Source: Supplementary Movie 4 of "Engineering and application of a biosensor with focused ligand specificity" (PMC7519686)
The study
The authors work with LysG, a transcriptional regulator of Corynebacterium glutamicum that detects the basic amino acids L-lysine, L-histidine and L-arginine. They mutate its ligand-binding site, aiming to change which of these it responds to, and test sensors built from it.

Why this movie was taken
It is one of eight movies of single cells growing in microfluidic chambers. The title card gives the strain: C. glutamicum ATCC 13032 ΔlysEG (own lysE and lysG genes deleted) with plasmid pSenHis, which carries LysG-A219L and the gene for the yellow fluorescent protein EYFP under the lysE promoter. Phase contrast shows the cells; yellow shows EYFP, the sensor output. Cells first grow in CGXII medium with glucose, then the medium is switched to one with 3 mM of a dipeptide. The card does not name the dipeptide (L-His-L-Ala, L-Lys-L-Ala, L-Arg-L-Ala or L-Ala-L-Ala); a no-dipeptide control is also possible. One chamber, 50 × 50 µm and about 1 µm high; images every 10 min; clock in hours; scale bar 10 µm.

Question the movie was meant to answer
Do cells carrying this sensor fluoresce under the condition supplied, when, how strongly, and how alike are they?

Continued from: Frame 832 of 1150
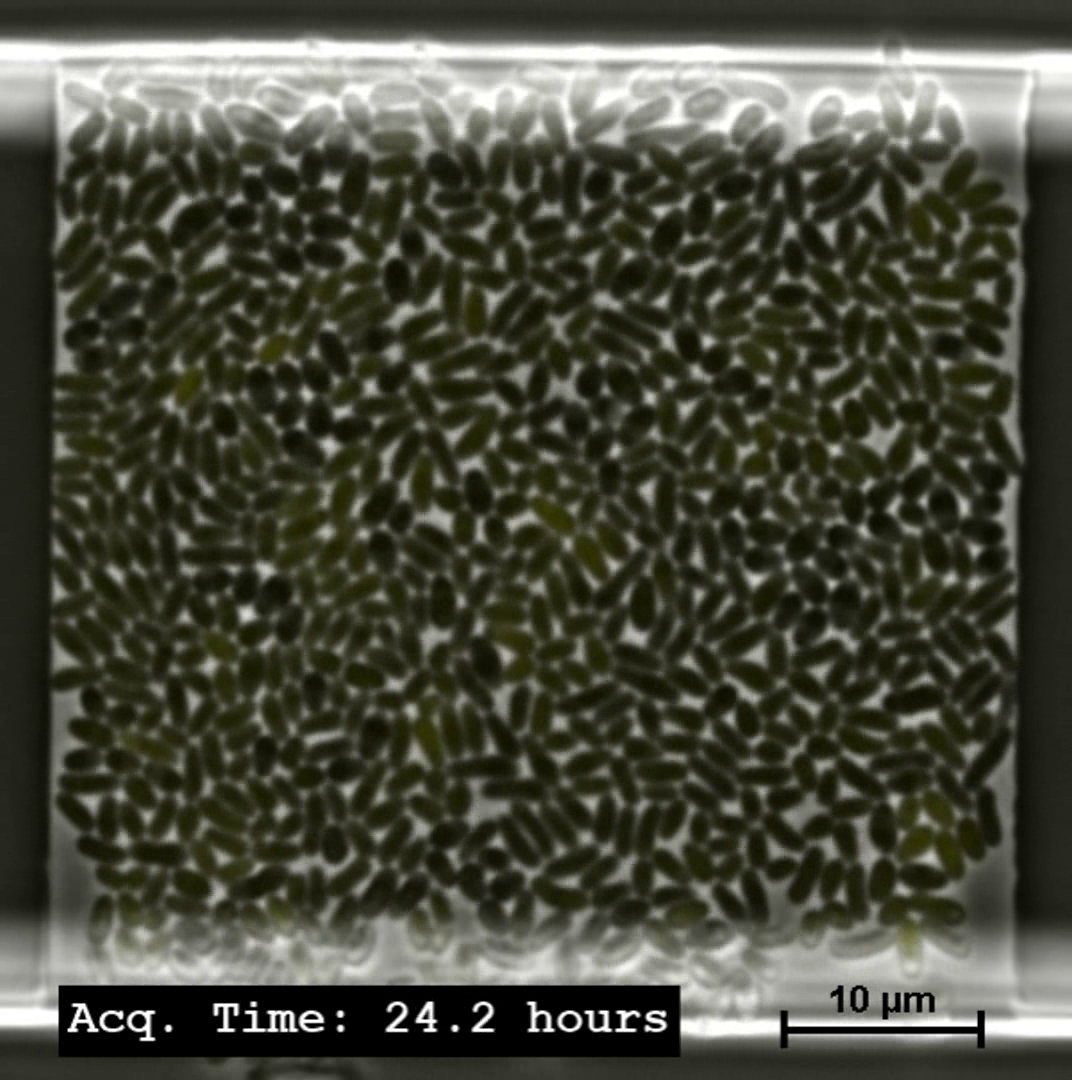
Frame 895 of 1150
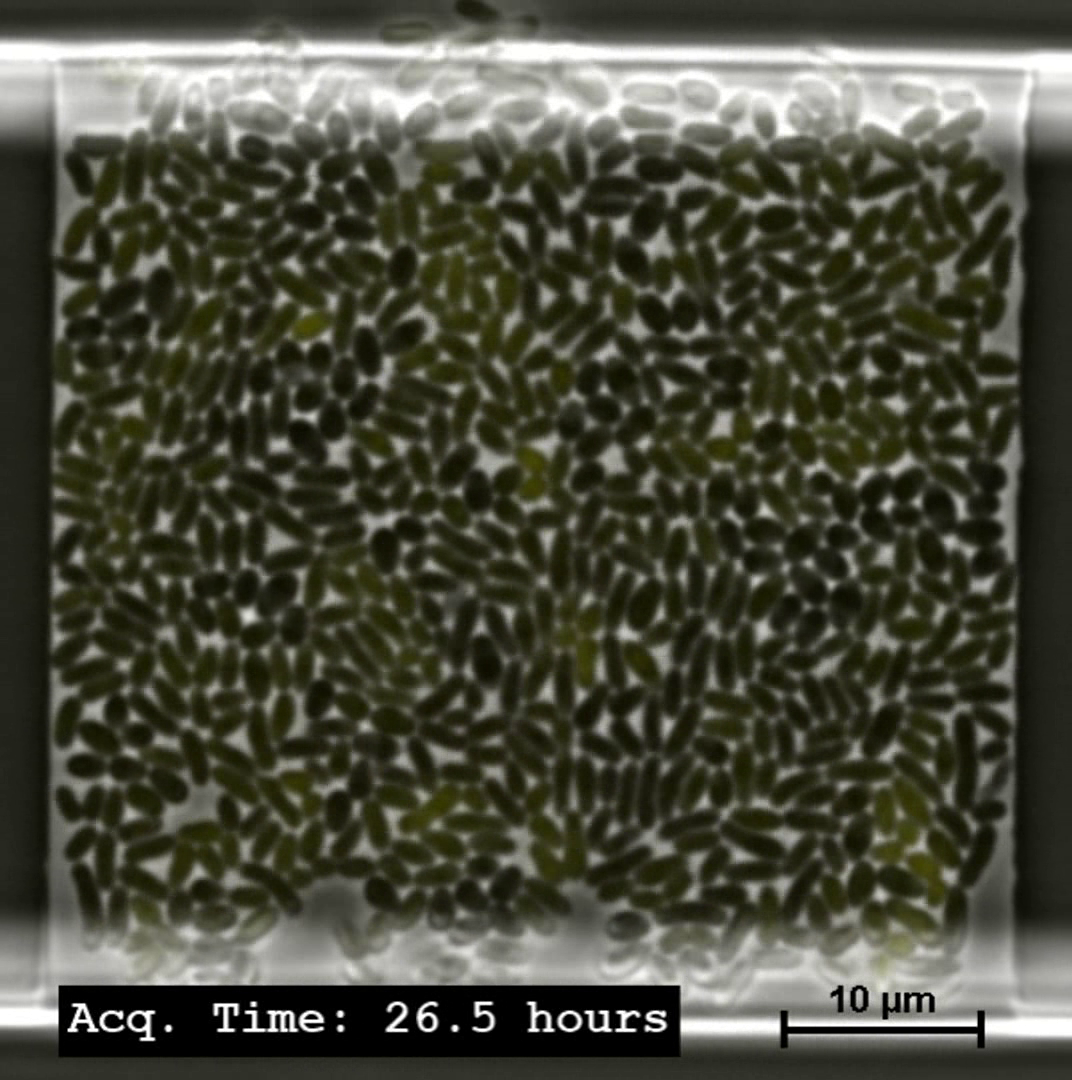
The sensor cells are still growing under Lys-Ala while their weak EYFP response creeps up, so induction and division coexist in at least some cells. Of the bright pair in the middle of the chamber, one partner elongates until about 24.8 h and becomes a two-lobed, probably hinged, pair by 25.5 h, both halves glowing. Dilution by division therefore has not erased its signal.

The original partners are meanwhile driven apart, from about 3 to 9 µm, yet both stay bright. That favours inherited causes, such as plasmid copy number, uptake capacity or carried-over EYFP, over shared surroundings. A patch of moderately bright cells also drifts from the interior toward the upper opening, as outward growth pressure would produce.

Clusters of plump, dark cells stay dark beside them. They may carry little plasmid, or be swollen, poorly expressing cells, though some could be rods seen end-on. New bays at the lower opening suggest that outflow sometimes exceeds refilling, consistent with slowed but not arrested growth. Lysine thus still looks a poor activator of LysG-A219L.

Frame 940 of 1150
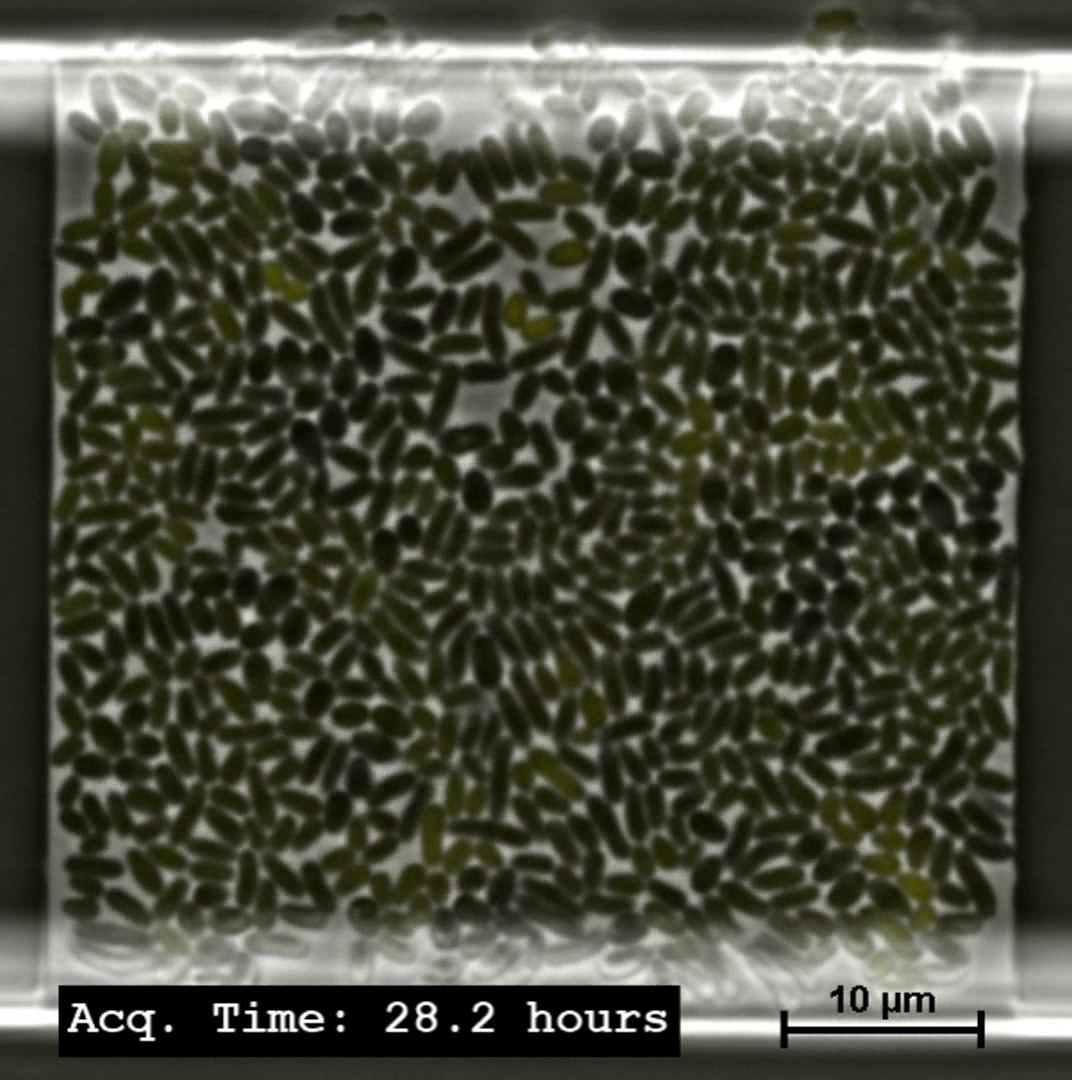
The sensor population appears to be splitting into cells that still grow and plump, dark cells that barely take part, while EYFP stays weak overall. The hinged bright pair travels about 8 µm toward the upper opening, carried by growth pressure, yet neither half visibly divides again in the roughly 2.7 h since it formed. That is longer than the 1.7 h doubling before Lys-Ala, which favours partial growth inhibition. Another bright cell nearby lengthens and by 28.2 h is pinched, probably hinged, so the response still permits division.

Several plump dark cells, by contrast, keep nearly the same positions while rods slide past. They may have swollen against the roughly 1 µm ceiling and become wedged, which makes end-on rods a less likely explanation. If lysine caused the swelling, LysG-A219L responds poorly even to high levels; weak expression or plasmid loss remain possible.

The moderately bright patch is largely gone from the upper edge, probably flushed out, so outflow as well as regulation shapes average brightness. Growing cells close the lower bays, although new interior gaps show that refilling is uneven.

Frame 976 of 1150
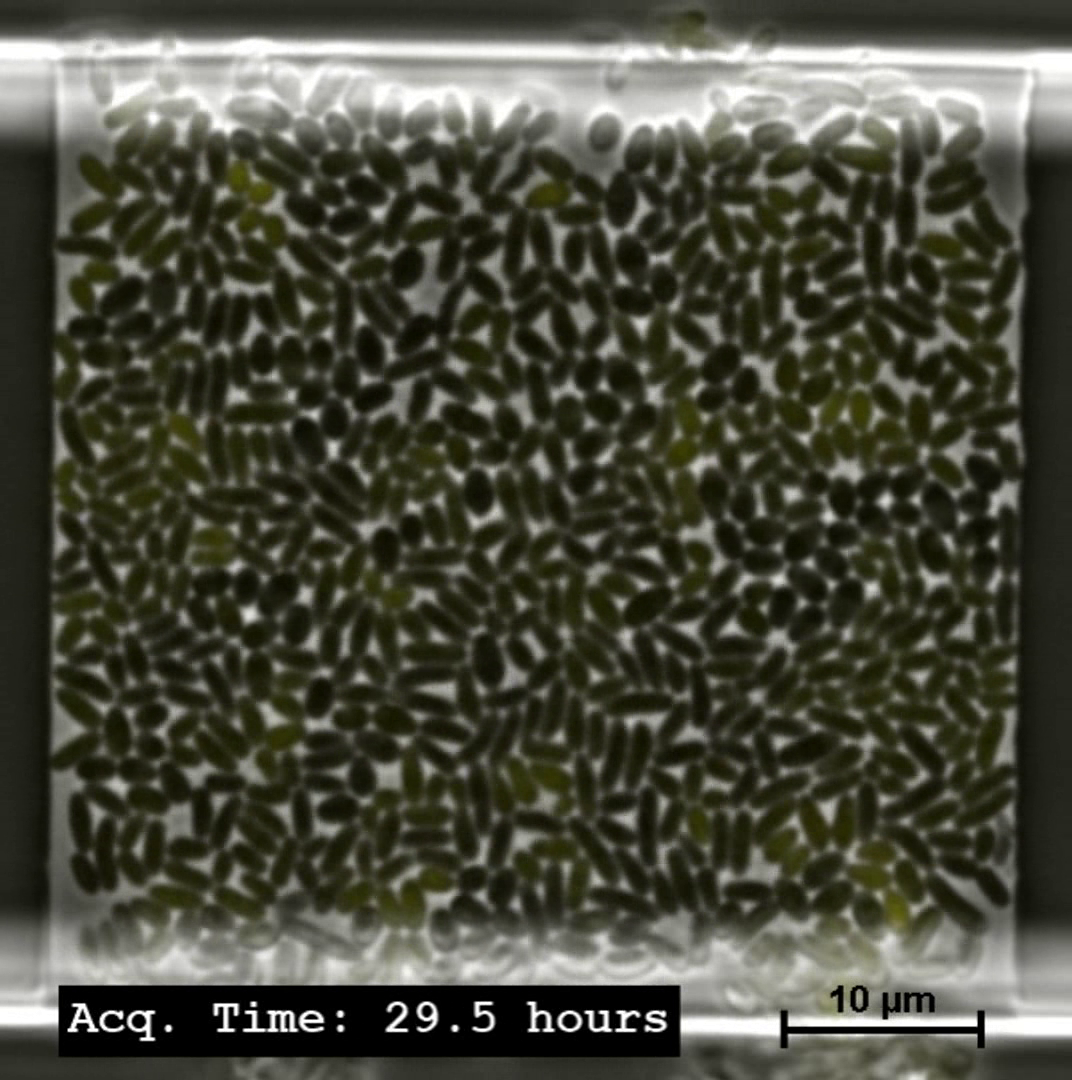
The Lys-Ala-fed cells are still pushing one another out of the chamber, and this now removes some of the best responders. A bay opens at the upper edge by 28.5 h and is mostly filled by 28.8 h, too fast for division alone, so compressed neighbours probably slide in. The hinged bright pair travels about 9 µm with this flow, reaches the opening and is gone by 29.2 h. It was never seen to divide again, but its disappearance reflects washout, not loss of EYFP.

In the other pinched bright pair, two bright bodies become a cluster of about four by 29.5 h. Division is probable, though a neighbour may have joined, so higher EYFP does not preclude proliferation.

Many plump dark cells hold almost exactly the same positions throughout, strengthening the idea that they are wedged and barely growing. Overall EYFP remains weak without a clear rise: almost 15 h after the presumed switch, LysG-A219L has produced no strong population-wide response to Lys-Ala.

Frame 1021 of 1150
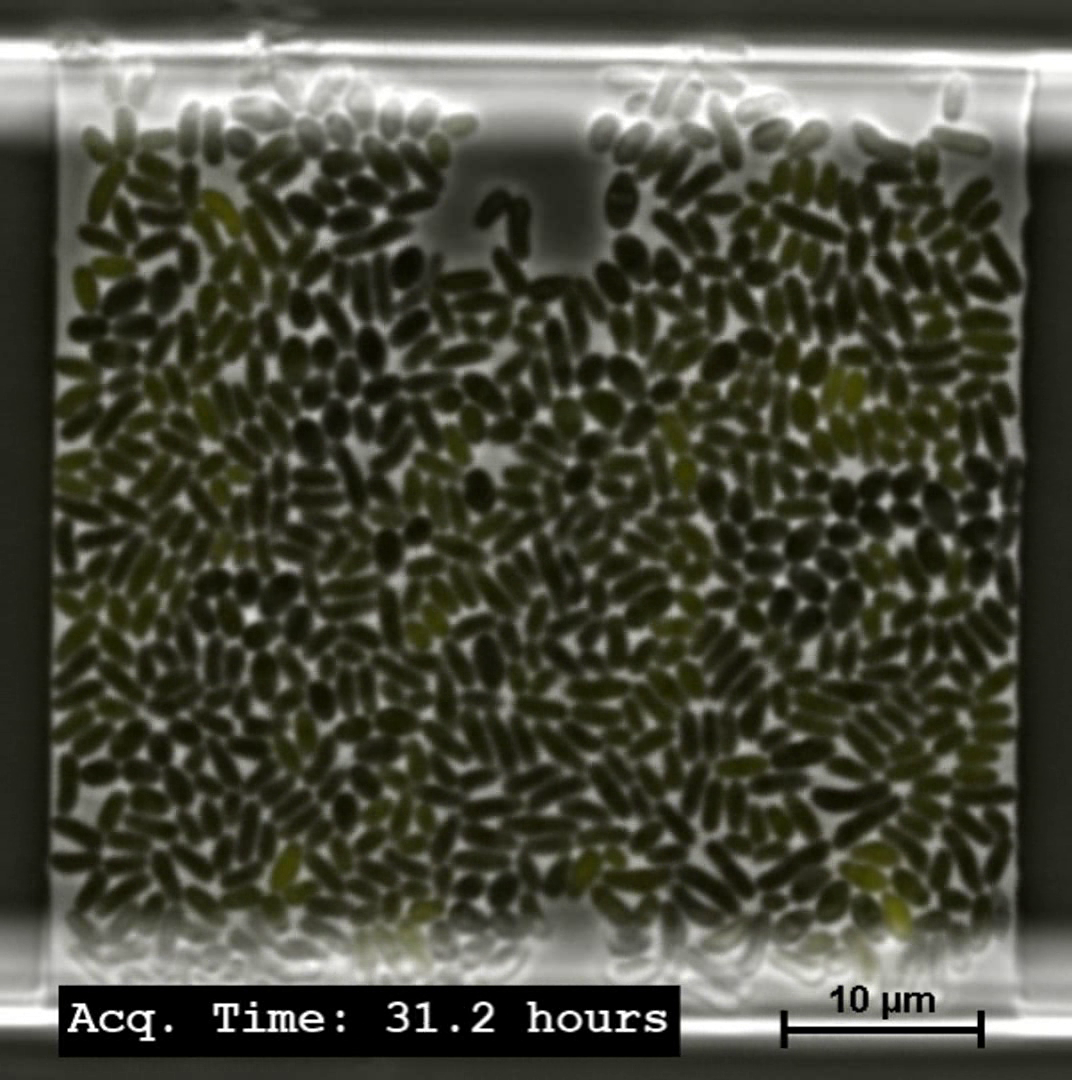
The Lys-Ala-fed cells that still move and grow are repeatedly flushed out, while swollen ones stay anchored. The bright cluster formed by the pinched pair is gone by 30.2 h, and another responder near the upper edge slides out soon after. Neither visibly fades inside the sheet first, so this is washout. A further bright cell then rides about 11 µm toward the same opening.

Between 30.8 and 31.2 h, a block roughly 8 µm across is lost from the upper margin, too fast for shrinkage and without obvious lysis ghosts. Plump dark cells bordering the breach scarcely move as their neighbours leave, which strongly supports wedging against the chamber ceiling.

Some responders are also nearly stationary: a short bright pair near one side wall stays put without clear division and may brighten slightly. Reduced dilution could account for that, so not all non-growing cells are dark. Washout may thus gradually enrich poorly growing cells, while EYFP across the population remains weak.

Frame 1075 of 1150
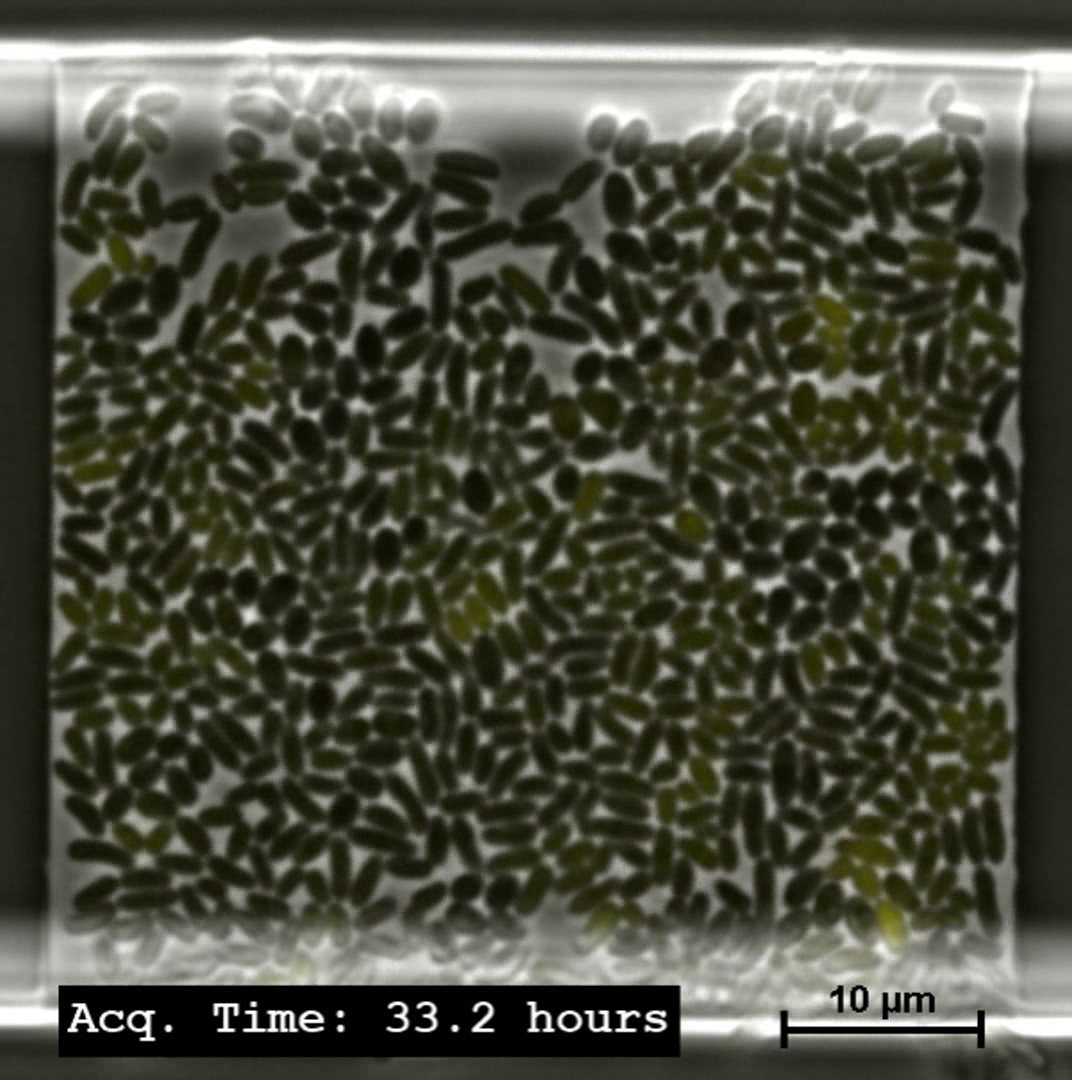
The Lys-Ala-fed cells repair a breach partly by real growth, which shows that a proliferating fraction persists about 18 h after the presumed switch. The hole at the upper margin first deepens, then fills over roughly 1.5 h, slower than the earlier sliding-in. Inside it, hinged pairs lengthen and a folded group appears by 31.8 h, as expected if cells divide and snap with room and fresher medium. The refilling cells are mostly long, slender and almost without EYFP, so fast growth may dilute the reporter, or they may carry little plasmid or lysine.

A bright pair toward one side wall, probably the one I called stationary, rearranges between 32.5 and 32.8 h into about three bright bodies. Division is possible, weakening the idea that its brightness simply reflects arrested growth. A rounded bright cell nearer the middle does stay single, while swollen dark neighbours hardly move.

A new gap opens at the upper margin by 33.2 h, so outflow continues. EYFP shows no clear population-wide rise.

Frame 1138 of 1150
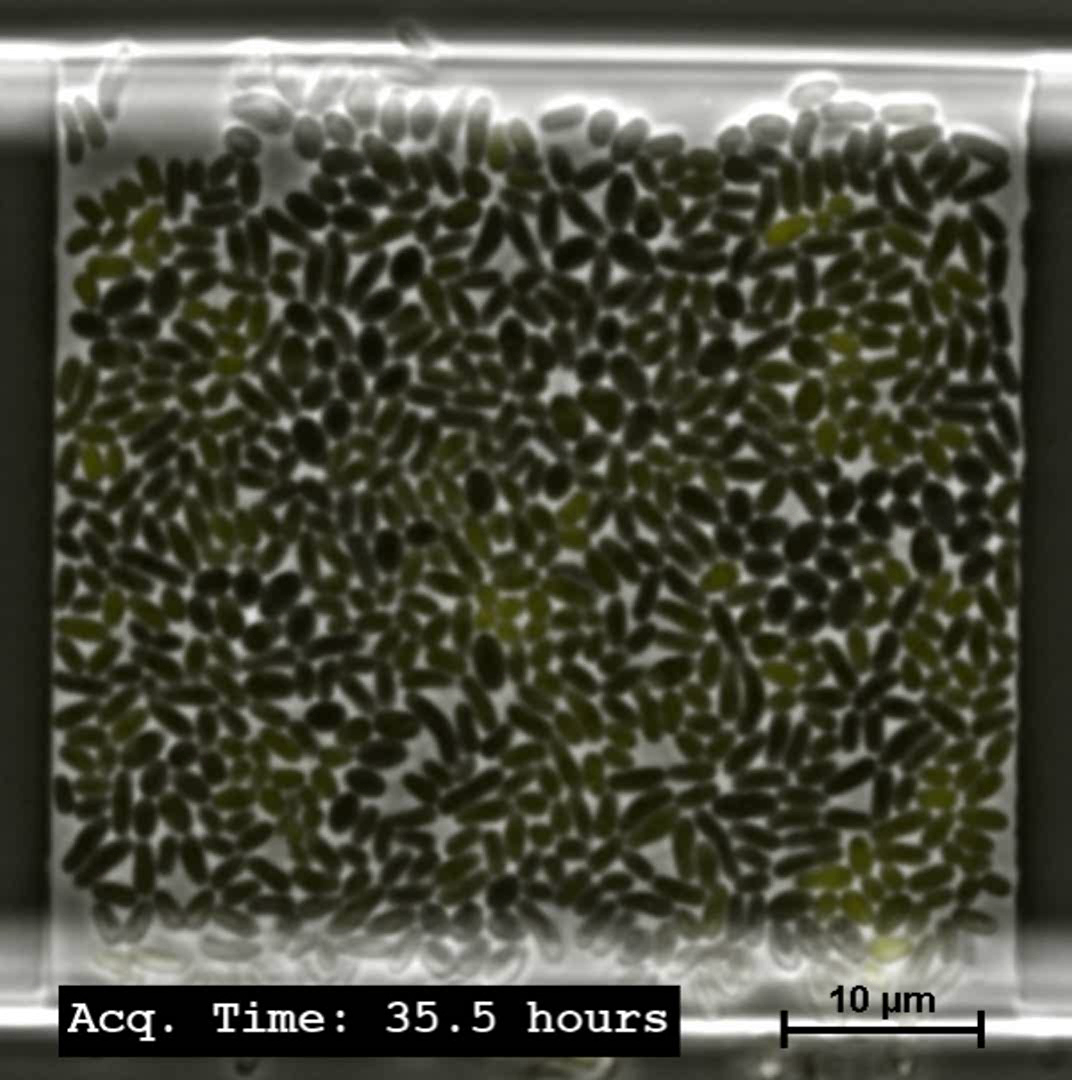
Dividing responders largely keep their EYFP, so in these cells slow synthesis roughly balances dilution. A bright rod near the middle narrows at its centre by about 34.5 h and is two bodies by 34.8 h, yet both are within about a tenth of its earlier brightness at 35.5 h. The bright group below it goes from about three rods to five or more short bodies, brightening slightly until about 34.5 h and then returning to its starting level. Another responder travels about 5 µm toward the upper opening alongside a smaller bright partner, probably its sister, and also stays bright. The brightest cell, at the lower corner, does fade after it lengthens and apparently splits, but it also slides into the glare of the opening, so dilution there is uncertain.

The upper breach has closed by about 34.5 h, so growth still balances much of the outflow, although fresh gaps open by 35.5 h. Two swollen cells that hardly move carry faint EYFP, so the swollen, wedged cells are not all dark as I implied.

Nearly 21 h after the presumed switch, the population holds a weak plateau: almost all cells remain slightly above their pre-switch level, about one in six to one in five stands clearly above the rest, and the typical cell is no brighter than several hours earlier. LysG-A219L thus supports only a low, uneven output under Lys-Ala.

